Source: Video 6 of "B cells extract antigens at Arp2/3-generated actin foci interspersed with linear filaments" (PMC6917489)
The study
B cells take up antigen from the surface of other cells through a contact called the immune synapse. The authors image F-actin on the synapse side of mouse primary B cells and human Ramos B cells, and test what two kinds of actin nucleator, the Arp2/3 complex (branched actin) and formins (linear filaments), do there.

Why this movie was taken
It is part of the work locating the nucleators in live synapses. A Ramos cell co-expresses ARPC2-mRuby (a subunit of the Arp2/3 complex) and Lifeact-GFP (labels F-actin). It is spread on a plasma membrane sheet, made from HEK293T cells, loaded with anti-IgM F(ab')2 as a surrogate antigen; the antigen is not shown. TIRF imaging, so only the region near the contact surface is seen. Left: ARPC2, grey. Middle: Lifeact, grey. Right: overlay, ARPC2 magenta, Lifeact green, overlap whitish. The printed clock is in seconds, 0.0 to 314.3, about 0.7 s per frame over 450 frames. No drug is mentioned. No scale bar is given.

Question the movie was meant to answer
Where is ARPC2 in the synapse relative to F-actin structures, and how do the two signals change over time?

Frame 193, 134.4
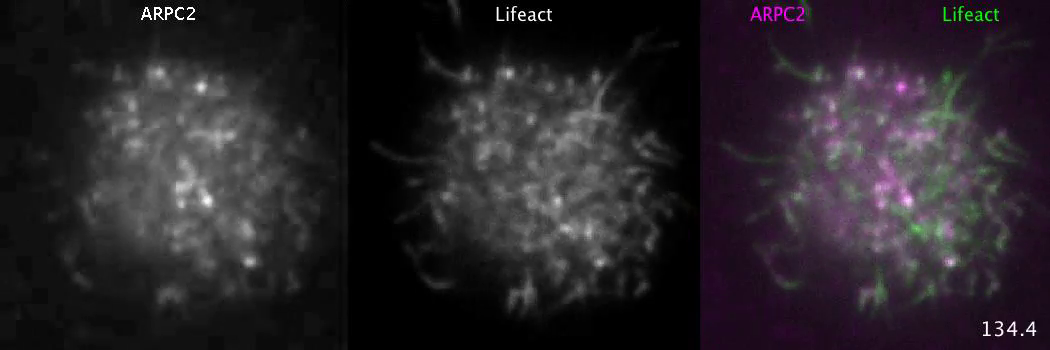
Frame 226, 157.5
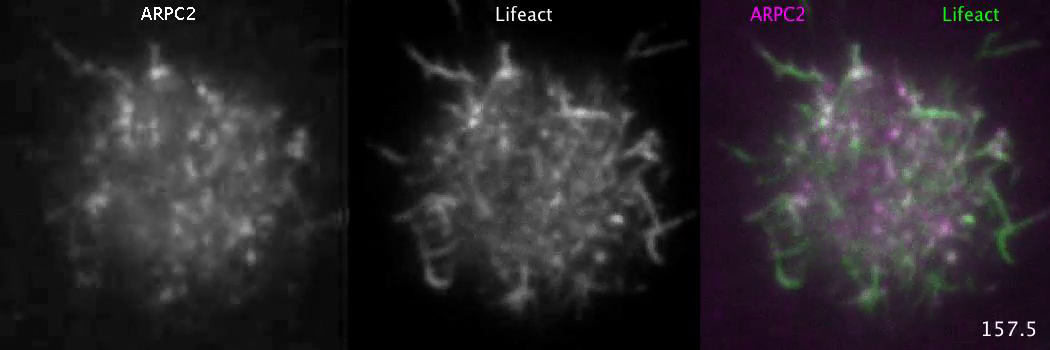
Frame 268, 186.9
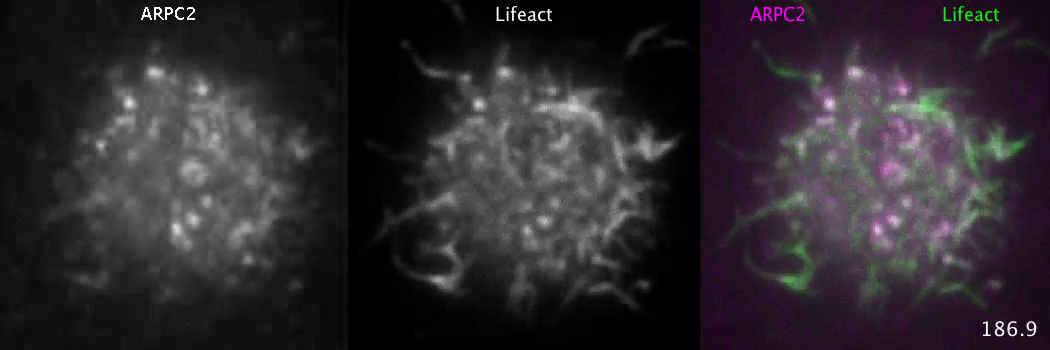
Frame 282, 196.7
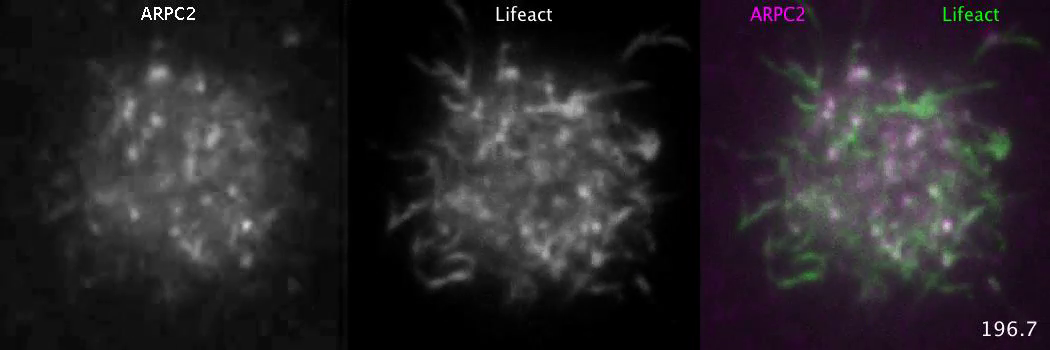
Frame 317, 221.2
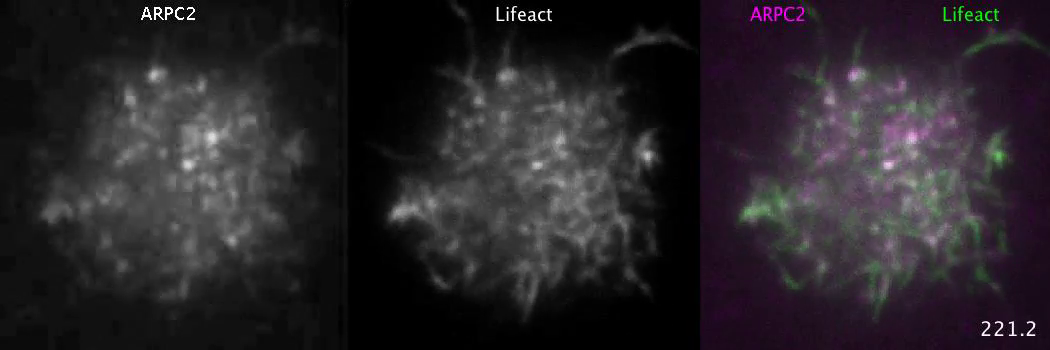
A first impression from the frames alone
Transient peri-central ring of linear actin around an ARPC2 ring. Seen: near 187-188 s the bright upper arc continues into a curved fibre down one side, with a thinner curved line on the other, so ARPC2-poor actin partly encircles an inner zone holding an ARPC2 ring. By 196.7 s the encirclement is no longer evident. The notes describe the arc and the ring separately. Known: other B cells form contractile actin arcs inside the peripheral network. Inference: this synapse may briefly attempt such an arc, failing to maintain it, rather than lacking the ability.

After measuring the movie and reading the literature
Brief actin arc on one synapse side
Once in one filmed B cell, for about 13 seconds, actin bundles that appeared at different times lined up as an arc along one side of the contact; it did not close into a ring and no overall inward movement was detected, so it is more simply read as short-lived fibres lining up than as a failed contractile ring.

Two tests come first. The decisive one for a contractile arc, a myosin IIA channel, cannot be run. The available one, inward movement of the arc as a whole, came out negative, with one sector dissenting. Everything below rests on one event in one cell.

The first reader saw a brief ring of linear actin around an ARPC2 ring and suggested a failed contractile arc. What is seen is an arc. Around frames 260-272, bright curved bundles lie along the top, right and lower right of the contact. Among central, large circles frames 266 and 269 score highest in the movie, and the three sectors are jointly strong only at frames 261-279. One circle fits them to 4.7 px, though its centre was not chosen independently.

It does not encircle. The left side at that radius is at or below the movie's median, and the thin left fibre was present from frame 250 and is not concentric. Nor is it centred on the ARPC2 ring, from which the segments lie on average 43 to 86 px. That ring is itself a bright focus that broadens and becomes only weakly hollow.

Timing points to separate objects. The upper bundle was bright from about frame 224, the right one rose and fell within about 257-284, and the lower-right one outlasted both. Over all centres and radii, other frames score as high or higher, at smaller radii. Against this reading, the right and lower-right bundles rose together.

Averaged over the arc, radial flow was ordinary for the movie (24th-46th percentile), but the up-right sector moved inward throughout frames 258-274 while the lower right moved outward at 266-270. The method recovered a synthetic contraction, an easier case than a turning-over mesh. Upper and right bundles are ARPC2-poor; the up-right and lower-right parts are not clearly so.

The source paper describes ARPC2-depleted fibres among foci and no large-scale segregation, and does not describe this event. The nearest opened paper, PMC9142150, reports sparse, less persistent arcs in some B cells on anti-IgM alone, so a partial arc is not surprising.

I infer that bundles formed at different times happened to line up (about 70%). A starting myosin arc (15%) or bundles edging a round feature (12%) remain open. No repeat was confirmed: one other movie was scored, reaching nearly the same score without a visual check, and two were viewed too sparsely to judge.

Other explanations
1. Myosin-II arc that starts and fails (about 15%). For: upper and right segments are ARPC2-poor and near-tangential; common circle; inward flow in the up-right sector; sparse, less persistent arcs are known on anti-IgM alone (PMC9142150). Against: no inward motion averaged over the arc, lower right outward at 266-270, upper bundle ~25 s older. Deciding test, a myosin IIA channel, cannot be run.
2. Bundles bordering a round membrane, antigen or organelle feature (about 12%). For: round dark patches edged by fibres at 265-272 and 371-386. Untestable: no membrane or antigen channel.
3. Compression, focus or drift artefact (about 3%). Against: seen over more than 10 consecutive frames, no duplicate frames.

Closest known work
PMC9142150 (opened, passages), nearest: primary B cells on anti-IgM-coated glass show discernible arcs in ~30% of cells, ~70% with ICAM-1; without ICAM-1 arcs are sparser and less persistent; the ICAM-1 network is mDia1-made, organised by myosin 2A and flows inward. Same: partial arcs with anti-IgM. Differs: glass, mostly primary or A20 cells, myosin imaged. PMC6917489 (source, opened in passages): same movie, fibres among foci, no arc described. PMC6591008 and PMC6599028: search openings only, not opened. Left as new: one unclosed arc in one Ramos cell on a membrane sheet, of unknown cause; my search was limited.

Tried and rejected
Global circle search (window not exceptional); central large-radius search (window highest); partial-ring injection; polar kymographs: the up-right peak steps from 66 to 53 px between frames 272 and 274, probably a switch of object, though flow there was inward earlier too; radial optical flow with synthetic contraction; ARPC2 ring profile; circle fits of segments. I withdraw my earlier statement that different fitted centres largely refute the finding: a common circle fits the three arc segments about as well (rms 4.7 px) as upper plus right alone (4.2 px). Not run, no calls left: scoring of Videos 5 and 11, visual check of Video 7's high-scoring frames. Cannot be run: myosin IIA, membrane or antigen channel, micron calibration. Checks failed on coding errors and were rerun.

